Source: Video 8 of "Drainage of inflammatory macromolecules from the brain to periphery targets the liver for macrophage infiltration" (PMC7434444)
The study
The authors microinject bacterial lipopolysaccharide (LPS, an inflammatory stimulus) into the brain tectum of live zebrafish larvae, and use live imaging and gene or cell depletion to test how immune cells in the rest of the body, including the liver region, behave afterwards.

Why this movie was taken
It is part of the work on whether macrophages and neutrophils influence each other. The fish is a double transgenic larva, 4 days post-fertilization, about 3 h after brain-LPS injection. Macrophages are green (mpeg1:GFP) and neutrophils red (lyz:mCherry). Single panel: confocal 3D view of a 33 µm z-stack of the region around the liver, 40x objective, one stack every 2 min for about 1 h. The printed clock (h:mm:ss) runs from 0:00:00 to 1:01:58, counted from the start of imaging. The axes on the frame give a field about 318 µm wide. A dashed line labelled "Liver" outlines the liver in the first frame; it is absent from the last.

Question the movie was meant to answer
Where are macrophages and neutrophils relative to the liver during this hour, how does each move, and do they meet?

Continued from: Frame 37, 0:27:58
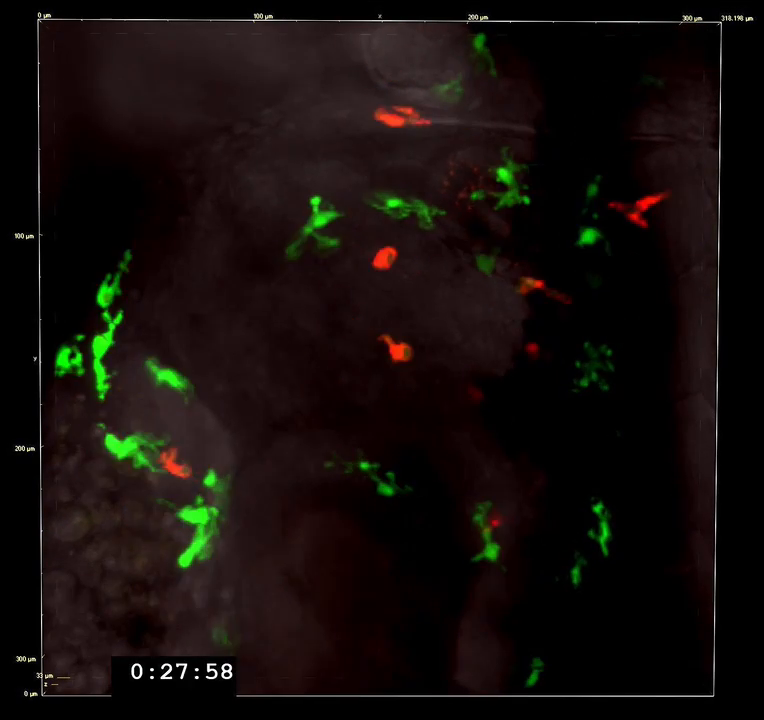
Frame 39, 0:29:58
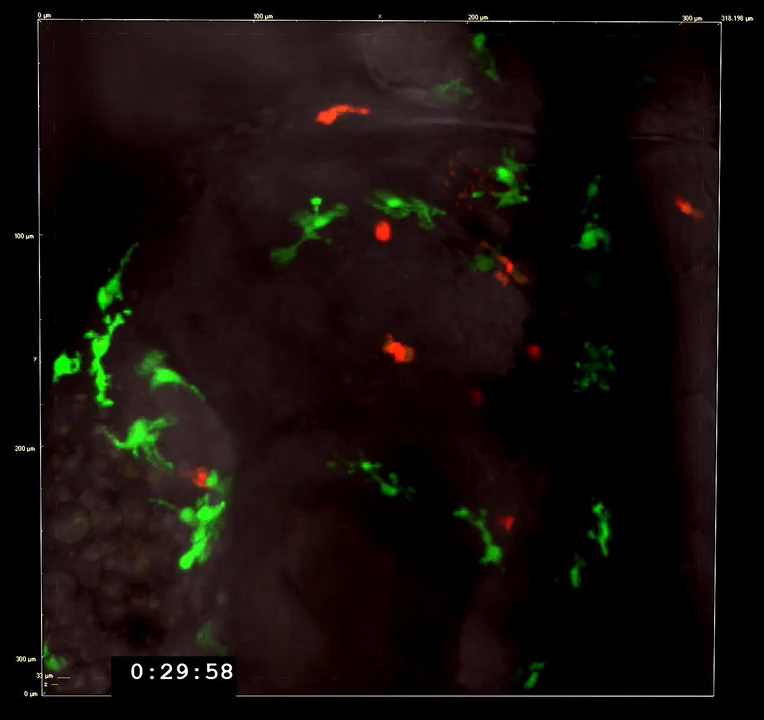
Neutrophils keep trading one macrophage neighbour for the next. The beaded neutrophil advances about 14 µm along the liver's edge and splays beside the small GFP-positive cell, touching it in projection. It passes this cell on the side away from the liver, whereas the first neutrophil had passed on the liver side. The two therefore share an edge crossing but not clearly one path. That first neutrophil, if correctly tracked, continues about 22 µm farther from the liver and becomes compact.

The oval neutrophil shifts about 12 µm toward a second macrophage at the liver margin, next to the branched one, and stops just short, while that macrophage barely changes, so the neutrophil made the approach. The central neutrophil shortens its protrusion and stays put. The one on the tissue boundary runs another 28 µm (14 µm/min), still following that surface.

Over the yolk, the neutrophil leaves its macrophage and moves about 13 µm to abut another, while the first macrophage spreads thin arms. Beyond the liver's opposite end, the spot enlarges and separates about 5 µm from its macrophage, favouring a neutrophil returning into depth over an engulfed fragment; the macrophage extends an arm the other way.

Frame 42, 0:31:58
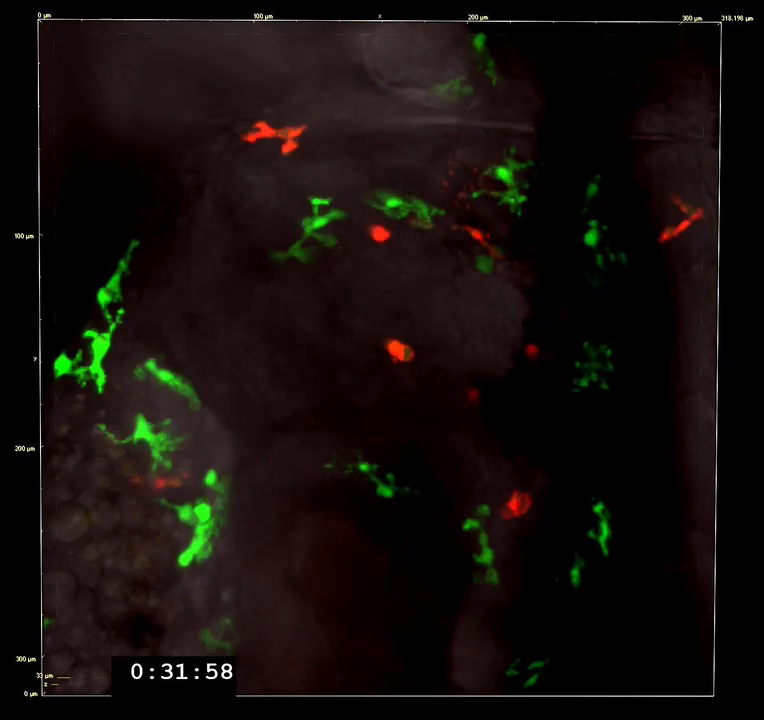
Neutrophils mostly pass macrophages by rather than staying with them. The beaded one moves about 19 µm, leaving the small GFP-positive cell behind as it narrows into a streak lying along the liver margin, just outside the outlined liver. It is thus travelling around the liver rather than into it, perhaps guided by the liver surface, and its contact with the GFP-positive cell was only passing. The oval neutrophil rounds up beside the liver-margin macrophage with almost no displacement, and the central one stays put.

The neutrophil on the tissue boundary makes a run of about 33 µm (16 µm/min), then splays several arms, perhaps sampling directions where the boundary bends. Over the yolk, a neutrophil abandons its latest macrophage and stretches, dimmer and probably deeper, about 19 µm back toward the one it left earlier.

Beyond the liver's opposite end, the neutrophil shifts about 10 µm as it enlarges and stays about 5 µm from its macrophage, further weakening the engulfed-fragment idea. Near the yolk edge, a compact macrophage extends to meet its macrophage neighbour, while another flattens into a rod along the margin.

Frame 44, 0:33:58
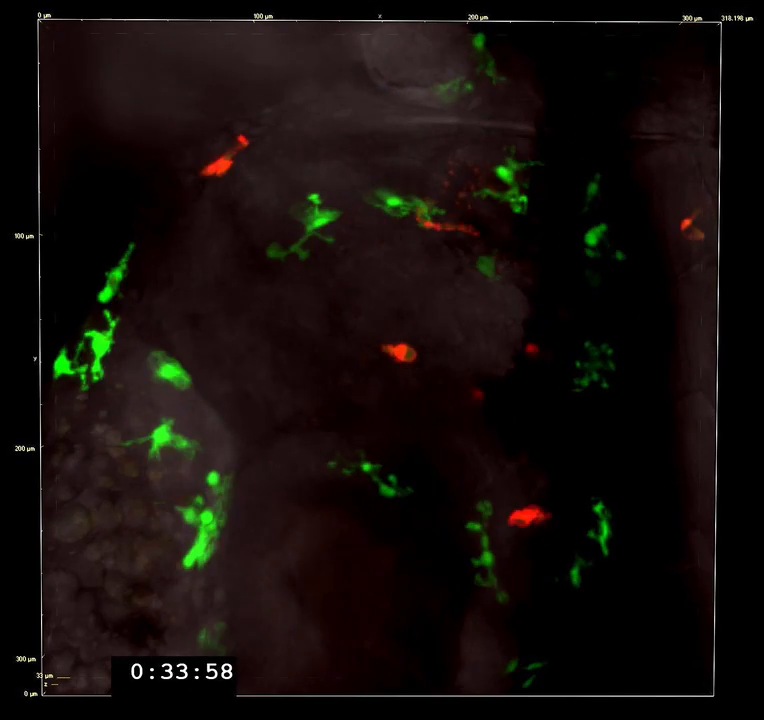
Neutrophils keep moving along tissue surfaces while macrophages test and drop contacts. The beaded neutrophil advances about 18 µm as a thin streak, and its tip now overlaps an arm of the liver-margin macrophage in projection. It still lies just outside the liver outline, about 10 µm from where the first neutrophil had been inside it, and this macrophage is not the branched one the first neutrophil had reached. The second cell therefore seems to follow the liver's outer margin rather than the first cell's route. The oval neutrophil beside that macrophage has vanished, most likely out of depth or into the circulation. It could instead have contributed to the streak, so identity is uncertain.

The neutrophil that splayed at the tissue boundary resolves into a bulky front and thin tail and runs about 25 µm round the bend, as expected if its arms were sampling directions. The dim neutrophil over the yolk disappears, consistent with moving deeper. Beyond the liver's opposite end, the neutrophil shifts about 7 µm, leaving a gap of about 8 µm to its macrophage.

Near the yolk edge, the macrophage pair draws apart and the rod-shaped one contracts into an oval, so both changes were brief. The central neutrophil stays put.

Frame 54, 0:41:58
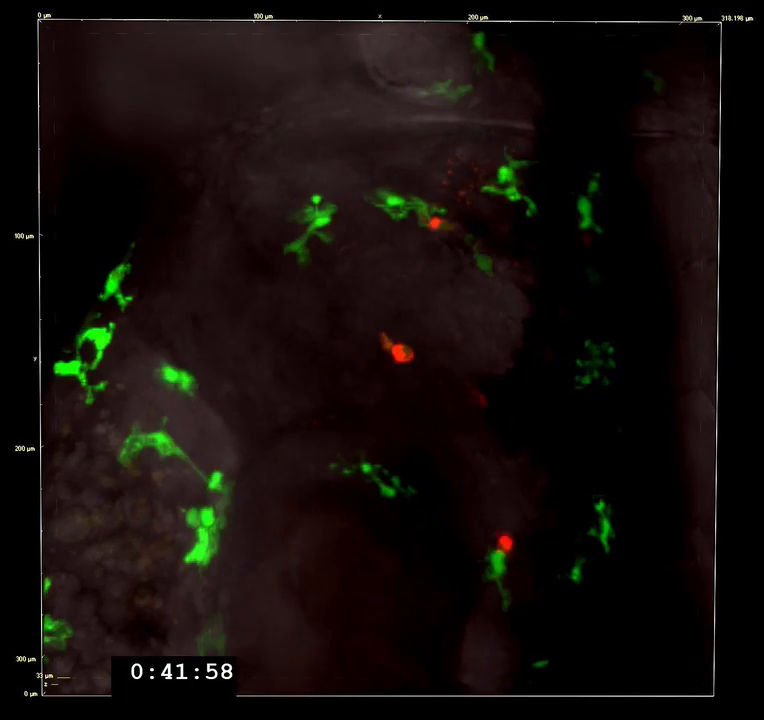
The streak-like neutrophil stops travelling and becomes the longest visitor yet to the liver-margin macrophage. It shortens by 0:35:58, rounds up, and then shifts only about 8 µm back and forth beside the macrophage's arm. Losing its elongated shape probably reflects loss of front-rear polarity. Local signals, adhesion or a narrow space could each explain the pause, and in projection contact remains unproven.

Beyond the liver's opposite end, the neutrophil crawls back and elongates against its macrophage by 0:39:58, then rounds up on it, about 16 µm from its start. The macrophage meanwhile draws in its long arm. This fifth apparent contact again favours repeated touching, with no sign of uptake.

The boundary neutrophil dims and disappears by 0:37:58, probably moving out of depth. Over the yolk, one macrophage stretches to its macrophage neighbour and then arches while keeping a thin link. Another forms a ring around a dark space without mCherry, perhaps a vacuole or curled arms. The central neutrophil only extends a short protrusion.

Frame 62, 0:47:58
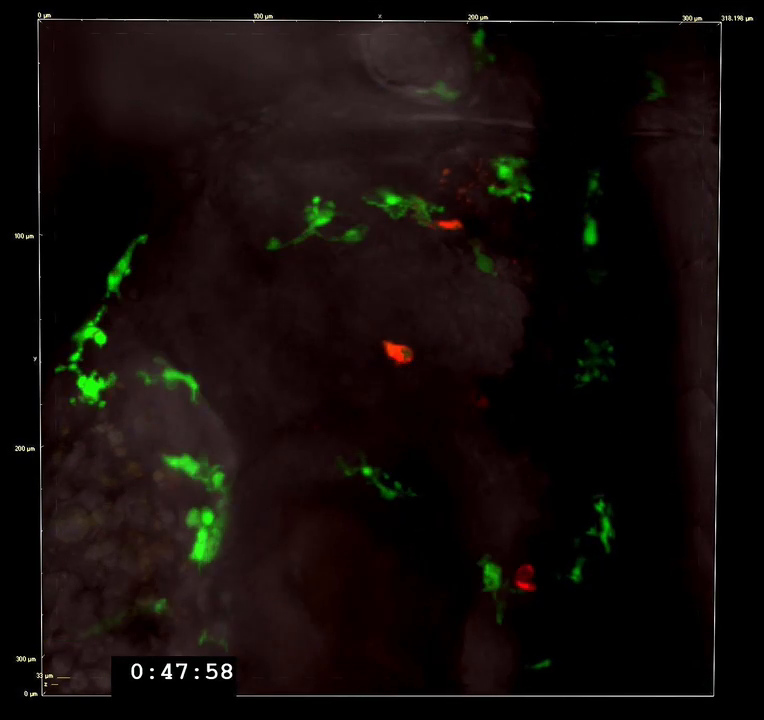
Neutrophils stay near two macrophages without being captured, even as both cell types change shape. The visitor to the liver-margin macrophage re-elongates by 0:43:58 yet ends only about 6 µm from its earlier position. It has thus regained a polarised shape without resuming fast travel, so lost polarity alone does not explain the pause; adhesion or confinement could still hold it. Beyond the liver's opposite end, the neutrophil slips around its macrophage, ending about 19 µm away with a dark centre, perhaps its nucleus or a curled body. The macrophage becomes compact and shifts only about 7 µm, leaving at most marginal contact.

A new macrophage crawls over the yolk from the field's edge, fully in view by 0:45:58. At 0:47:58 only a faint streak remains, its tip nearly 40 µm farther in; it may be the same cell stretching deeper, but identity is uncertain. The arched yolk macrophage loses its thin link by 0:43:58, then moves about 20 µm to rejoin its neighbour, again showing that macrophages can relocate. The ring opens into a curved arm, favouring curled processes over a vacuole. At the liver's edge, the branched macrophage spreads opposing arms across about 45 µm, probably probing. The central neutrophil stays put.

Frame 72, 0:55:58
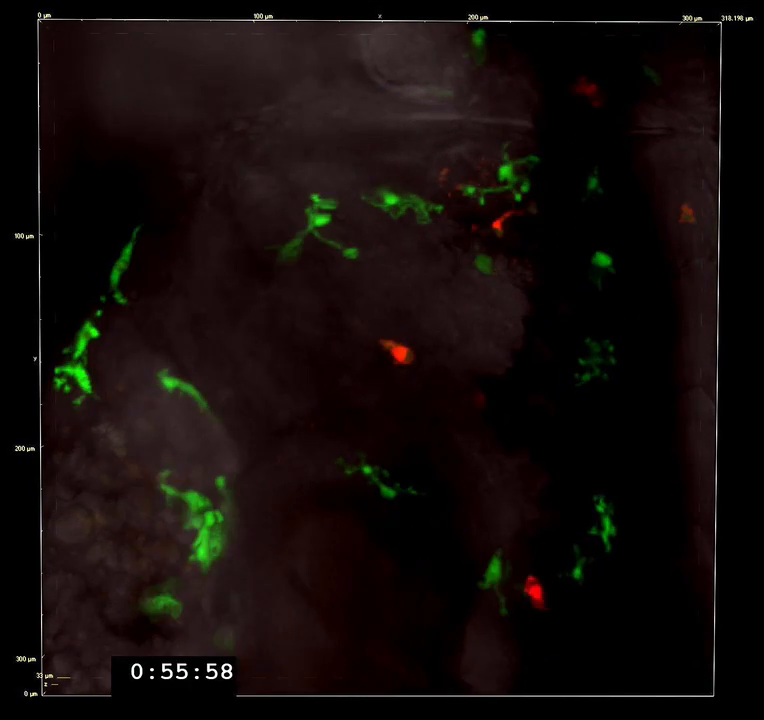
The neutrophil visiting the liver-margin macrophage ends its long pause and leaves, so whatever held it was reversible. It drifts only about 4 µm by 0:49:58 and becomes compact, passes the outer side of the small GFP-positive cell by 0:51:58, then splays outside the liver. It finishes about 25 µm from its start with a thin arm toward a branched macrophage. It first goes back along the margin it came in by, then turns away from the liver. A second mCherry signal beside it at 0:51:58 leaves its identity uncertain.

Other neutrophils arrive without stopping at macrophages. One enters from the field's edge, moves about 22 µm in 2 min, then turns. Another appears above the liver, forks and dims. A dim one over the yolk, probably deep, fades by 0:53:58.

Beyond the liver's opposite end, the neutrophil nears its macrophage, then ends about 8 µm from its start. Its dark centre disappears, favouring a curled body. A macrophage outside the liver relocates about 15 µm with no neutrophil touching it, so its movement needs no encounter. Over the yolk, a branched macrophage stands out again by 0:53:58 near where the faint streak ended, consistent with the entering cell rising back into view. The central neutrophil stays put.

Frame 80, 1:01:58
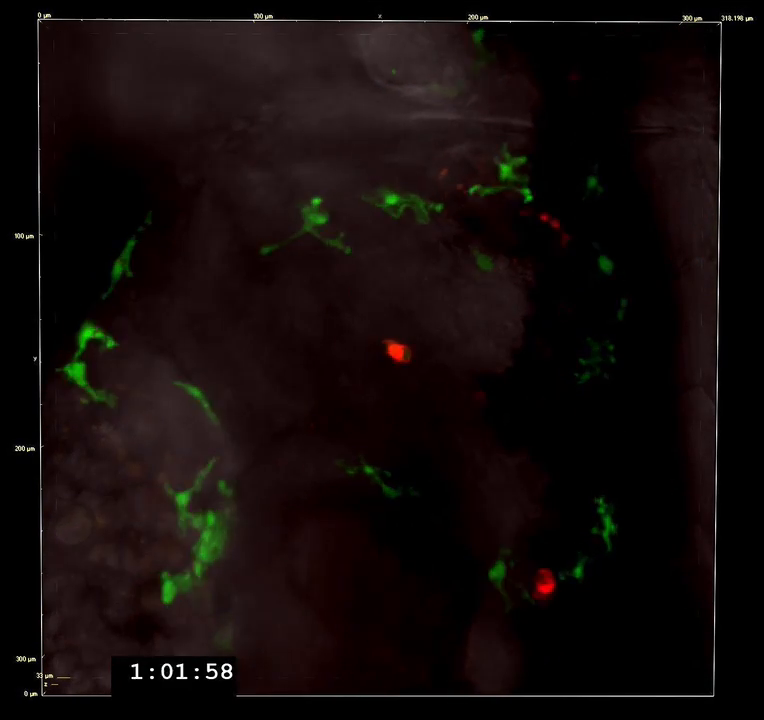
The neutrophil that had splayed outside the liver leaves without engaging the branched macrophage. It becomes compact and reshapes almost in place until 0:59:58, then apparently runs about 26 µm (13 µm/min) outward as a beaded streak, passing close to the macrophage's arm. It sets out from outside the liver, so it joins at most the outer end of the first neutrophil's exit path, and the cell's identity is not certain. Other neutrophils fade from view, one at the far edge by 0:57:58, probably out of depth.

Beyond the liver's opposite end, the neutrophil rounds up and shifts about 7 µm away from its usual macrophage, nearing another's thin arm. Over the yolk, macrophages instead meet one another: a separate one extends an arm and joins its neighbours in projection by 1:01:58, with no neutrophil involved.

Over the hour, macrophages stay mostly around the liver, while most neutrophils travel through the area and meet them briefly. The central neutrophil never leaves. No engulfment is evident, and without controls or intervention in this movie, neither LPS-driven recruitment nor mutual influence can be concluded.

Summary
Two innate phagocytes share the tissue around the liver but work differently. Macrophages mostly keep their positions and reshape their arms, consistent with surveying tissue, with occasional relocations of 15-20 µm (0:19:58, 0:47:58) and one cell entering over the yolk (0:43:58-0:45:58). Most neutrophils crawl in bursts, often 7-16 µm/min, with pauses, probably by actin protrusion and rear contraction. One apparently left the liver region between 0:19:58 and 0:23:58, crossed a macrophage at 0:25:58 and moved on. A second reached the liver's edge near that exit but then followed the outer margin (0:27:58-0:33:58), lingered beside a liver-margin macrophage until about 0:49:58, then probably left outward by 1:01:58. Beyond the liver's opposite end, a neutrophil touched and left one macrophage about five times. Two cells in the liver region broke the pattern: a central neutrophil never relocated, and an oval GFP-positive cell vanished by 0:15:58. Fewer neutrophils are visible late. The mCherry of those that remain stays bright, so they probably left the imaged volume rather than bleached. GFP does dim late, so thin macrophage arms may be missed.

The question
The movie answers partly. Most macrophages lie around the liver, along its margin and near the yolk (0:00:00, 1:01:58), and mainly remodel in place. Neutrophils travel around the liver and at least one apparently through it; only the central one stays throughout. The cell types meet repeatedly in projection, usually briefly (0:05:58, 0:25:58, 0:29:58), with longer proximity at a liver-margin macrophage (0:33:58-0:47:58). Neutrophils made many of the approaches, but either cell could withdraw. True contact and liver residence remain uncertain because 33 µm of depth is compressed and identities are lost between 2-min stacks. A companion movie, described as showing these cells around the liver normally, also shows neutrophils overlapping macrophages and moving on, and there the overlap holds as the volume is rotated. Brief meetings alone are therefore not evidence of an LPS effect. Without matched controls or cell depletion, this movie cannot show LPS-driven recruitment or mutual influence.

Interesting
1. The central mCherry-positive cell stays put for an hour while others crawl, though it extends and retracts a short protrusion (0:27:58, 0:41:58), so it looks alive rather than inert. A small patch of weaker mCherry lies at one end (0:31:58, 1:01:58). Similar patches occur in travelling neutrophils, so the patch is no good evidence that a macrophage holds it. It could be an arrested or confined neutrophil; a cell expressing both reporters is possible, and neutrophil-macrophage double-positive cells have been described in injured zebrafish larvae [PMC7604347]. Its immobility is clear; the cause is not. Single optical sections, a membrane label and a death reporter would test this.

2. Neutrophils repeatedly move along surfaces: one follows the liver's outer margin in and back out (0:29:58-0:33:58, 0:49:58-0:51:58), another a tissue boundary (0:25:58-0:33:58). The first neutrophil's route inside the liver outline is different, meeting the second's mainly at the edge crossing. After injury elsewhere in zebrafish larvae, neutrophils and macrophages crawl along the outer surfaces of vessels [PMC7604347], so vessels or tissue clefts may guide these cells too. I am moderately confident in the surface-following, less in single-cell identities. An endothelial reporter with faster volumetric tracking would show whether they crawl inside or outside vessels.

3. The oval GFP-positive cell holds its place for about 14 minutes, then disappears within one interval. It may be a vessel-associated macrophage released into blood, but movement out of depth or lysis is possible; confidence in release is low. Photoconverting such cells alongside a vessel label, with vehicle-injected controls, would test this and any link to LPS.

